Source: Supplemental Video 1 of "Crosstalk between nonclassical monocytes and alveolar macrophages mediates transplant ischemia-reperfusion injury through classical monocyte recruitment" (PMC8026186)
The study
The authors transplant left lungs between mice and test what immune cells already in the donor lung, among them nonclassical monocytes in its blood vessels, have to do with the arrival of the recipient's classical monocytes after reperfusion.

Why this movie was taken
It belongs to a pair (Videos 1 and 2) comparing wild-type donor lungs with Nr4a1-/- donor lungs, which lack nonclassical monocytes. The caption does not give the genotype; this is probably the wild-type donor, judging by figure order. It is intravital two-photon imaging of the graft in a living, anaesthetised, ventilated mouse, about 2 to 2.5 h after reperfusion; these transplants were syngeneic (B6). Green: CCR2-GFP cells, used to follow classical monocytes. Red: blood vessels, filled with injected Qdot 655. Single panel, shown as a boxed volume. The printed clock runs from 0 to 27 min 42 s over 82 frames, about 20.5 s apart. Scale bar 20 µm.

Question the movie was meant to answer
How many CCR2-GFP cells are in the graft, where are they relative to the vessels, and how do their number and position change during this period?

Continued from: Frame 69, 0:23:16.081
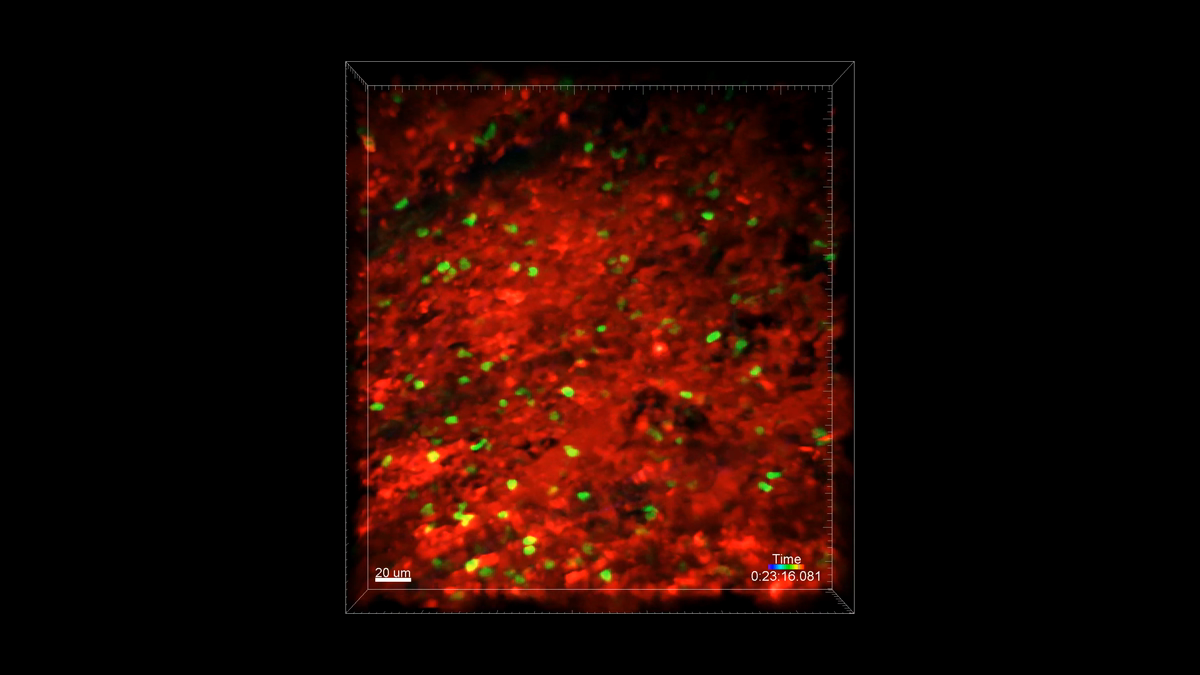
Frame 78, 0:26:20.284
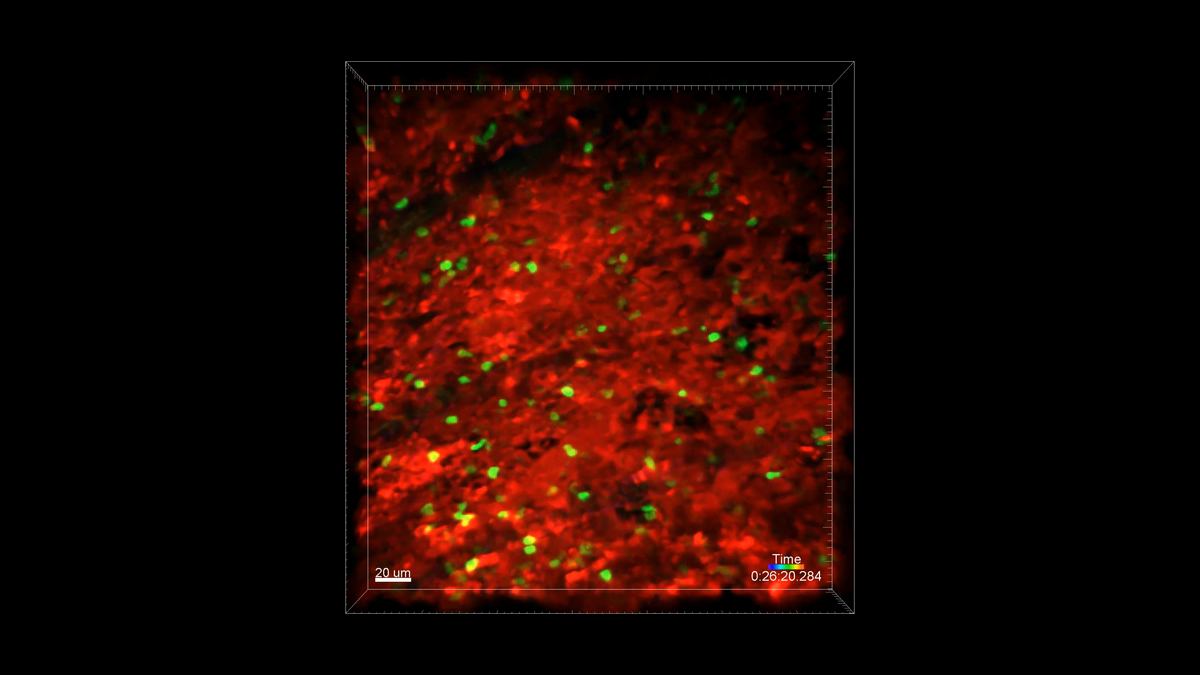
Monocytes keep detaching and re-arresting in the capillary bed, but a majority of the CCR2-GFP cells present at the start still hold their places, more than 20 minutes on. One member of a side-by-side pair is there at 23:57 and gone by 24:17 while its partner stays, so release is decided cell by cell, even where neighbours probably share similar flow. The bright Qdot clump clears in the same step, but nearly 100 µm away, so the coincidence suggests no direct link.

An elongated cell below the lower dye-free gap holds until 24:38, then travels in visible steps: about 10 µm by 25:18, with an intermediate position at 24:58, and a further 8 µm or so to one side by 25:59, rounding and lengthening as it goes. Such short steps with shape change fit crawling or slow squeezing along a capillary better than detachment into the blood. At the gap's upper edge, another lengthens by 25:18 and is compact again by 25:59, having barely moved: active shape change without travel.

Elsewhere, two bright cells that arrive in the mesh by 23:57 hold until 25:59, and by 26:20 only a small remnant is left, so some captures last only minutes. Losses and arrivals are nearly equal, with no net accumulation.

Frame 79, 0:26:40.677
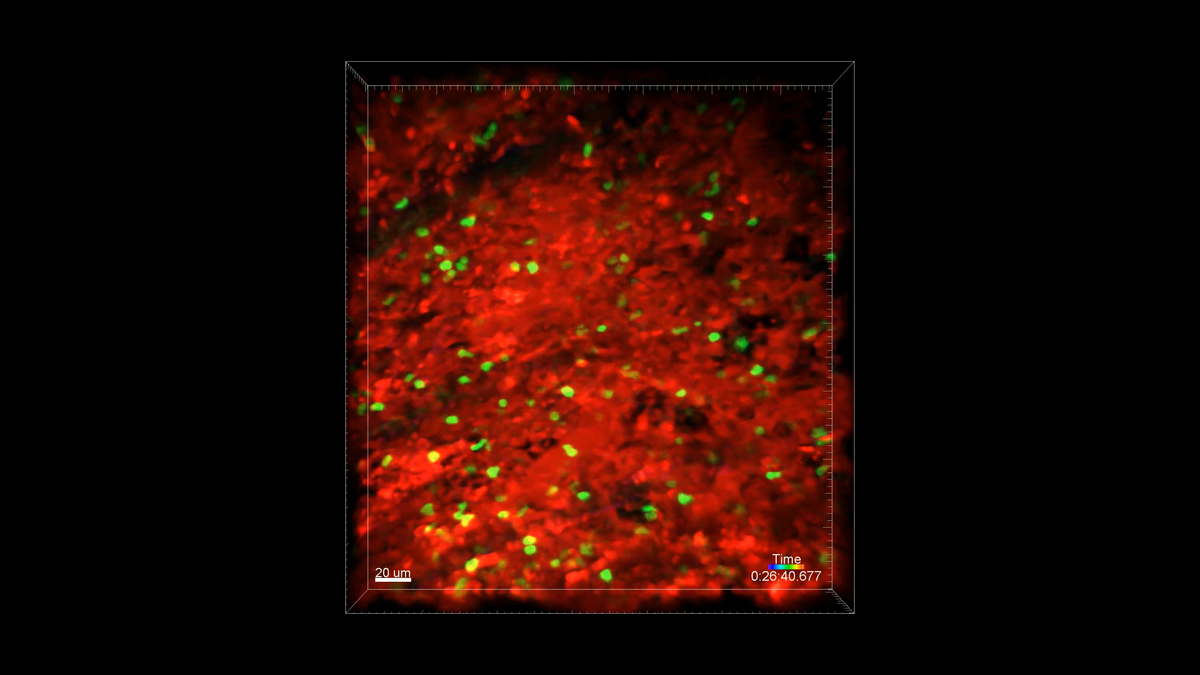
Monocytes arrive in a small burst: within one 20 s step about eight CCR2-GFP cells appear in widely separated parts of the capillary bed, against about three losses. One joins an existing small group, an elongated one lies in the mesh beyond the upper dye-free gap, and another sits near the graft's imaged edge; several of the rest are dim. The brighter ones had no signal at their sites in the step before, so they are probably captures from blood. The whole field, dye included, also brightens by roughly a sixth in this step, so some of the dim ones may only have become easier to see, and a slight change of depth could do the same.

A bright cell appears near the lowest dye-free gap just as a dimmer cell, nearly 30 µm away on the gap's other side, disappears. This could be one cell that detached, drifted and re-adhered, or a separate loss and capture; crawling is unlikely at that speed. A solitary cell elsewhere lengthens with little displacement.

Nearly all other cells, including the stacked pair and the curved cell, stay arrested. Arrivals outnumber losses here, but one step cannot show lasting accumulation, because earlier captures often lasted only minutes.

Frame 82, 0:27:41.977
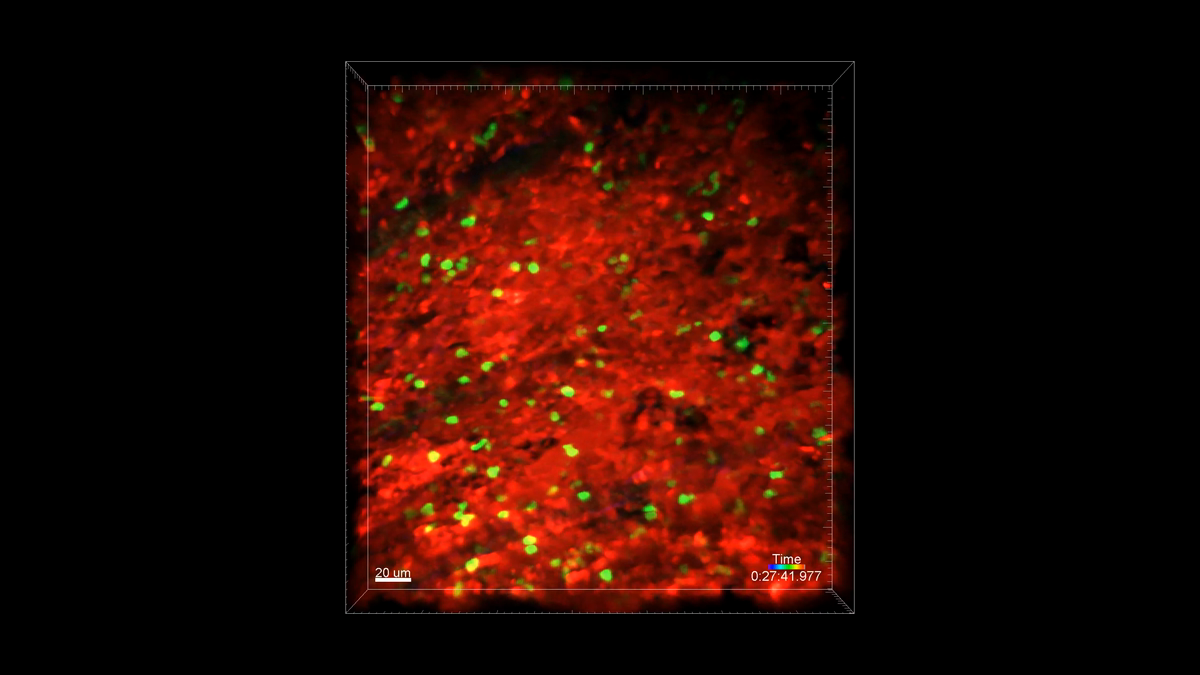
Monocyte exchange continues to the end of the movie, and much of the last arrival burst is already undone: about five of its cells, mostly dim and including the one at the imaged edge, are gone by 27:01. An older cell at that edge, which had been held about five minutes, has left too. The brighter arrivals stay. One of them shifts about 9 µm from its small group by 27:01 and then holds, while another cell appears alone in the dye-filled mesh and stays, probably captured from blood. A curved cell visible only at 27:21 was probably passing through. At that moment a second cell touches an arrested one, and by 27:41 the two lie about 11 µm apart, so contact need not mean lasting aggregation. A cell beside a middle dye-free gap lengthens by 27:01 with little displacement, suggesting shape change while still held.

Most other cells remain arrested. Over nearly 28 minutes the graft retains about 70 to 75 bright monocytes, or about 100 counting dim ones, through slow, reversible exchange, without clear accumulation. Most overlap perfused vessels, but no exit from a vessel is demonstrated, and nonclassical monocytes' role needs the paired movie.

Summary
Classical monocytes reach this reperfused lung through the blood and are held along its capillary mesh. From 0:00 about 70 bright CCR2-GFP cells, and 90 to 100 counting dimmer ones, are already present, so most recruitment came before filming. About 60% of the bright cells seen at the start, including a stacked pair, hold the same spot to 27:41. Blood crosses a lung capillary in about a second, so these cells are held by adhesion, trapping or prior exit from the vessel. Long holding alone does not separate these, because marginated monocytes can stay in lung capillaries through prolonged washout [PMC5870457].

A smaller population exchanges with the blood or repositions. At 7:52 a passing streak ended in a cell that held for about two minutes and left. One cell held for more than three minutes was leaving at 3:46. Others moved 7 to 20 µm in steps with shape change, which suggests crawling, squeezing or being pushed. Exchange was highest from about 18:50 to 20:10, roughly double the usual rate, when a chain of about six cells formed; it loosened after 20:52. About eight cells appeared together at 26:40, but some five were gone by 27:01. Bright Qdot clumps lodged and cleared, so local flow probably varied. Arrivals and losses nearly balanced.

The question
The movie answers this partly. In a field about 260 by 285 µm, bright cells number 71 at the start and 75 at the end, ranging from 65 to 81, so no clear accumulation occurred, although a small change could be missed. Changes in overall image brightness, largest at 26:20 to 26:40, make dim cells harder to count.

Most cells overlap or adjoin Qdot-filled vessels, and a few border dye-free gaps. The frames at 0:00, 6:30, 17:07 and 27:41 show many fixed positions. The steps at 3:26 to 4:06, 19:10 to 19:30 and 26:20 to 26:40 show exchange.

A projected volume cannot separate intravascular from extravascular cells, and no exit is demonstrated. In the paired movie, a field of similar size holds far fewer cells, about 10 to 26 bright ones, and they keep their places less often. That fits a lower classical monocyte number without nonclassical monocytes, but it compares one graft with one, and the genotype of this movie is inferred.

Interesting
1. Monocytes may have two retention states: some hold for the whole movie, others for only minutes. Long holders may be firmly adherent, trapped or already outside vessels. I am confident the durations differ, but not why. Track dwell times in 3D, label endothelium, and block integrins during imaging.

2. Very bright Qdot clumps lodge, change shape and clear, and may share flow events with monocytes. From 4:47 to 5:28 a clump and a nearby monocyte slid in much the same direction, yet at 15:04 another monocyte set off toward a clump before that clump moved. The clumps could be dye-laden leukocytes or small thrombi. The behaviour is clear, the identity uncertain. Label neutrophils and platelets, and measure nearby red-cell speed to test whether clearance alters monocyte movement.

3. The dye-free gap low in the field becomes less dark: its dye signal rises from about 0.6 to 0.7 of the field's median between the start and 17:07, then stays there. Capillary filling, plasma leak or alveolar collapse could cause this, but so could slight drift in depth. My confidence is low. Label airspaces, compare optical sections, and co-inject a large dextran to detect leak.

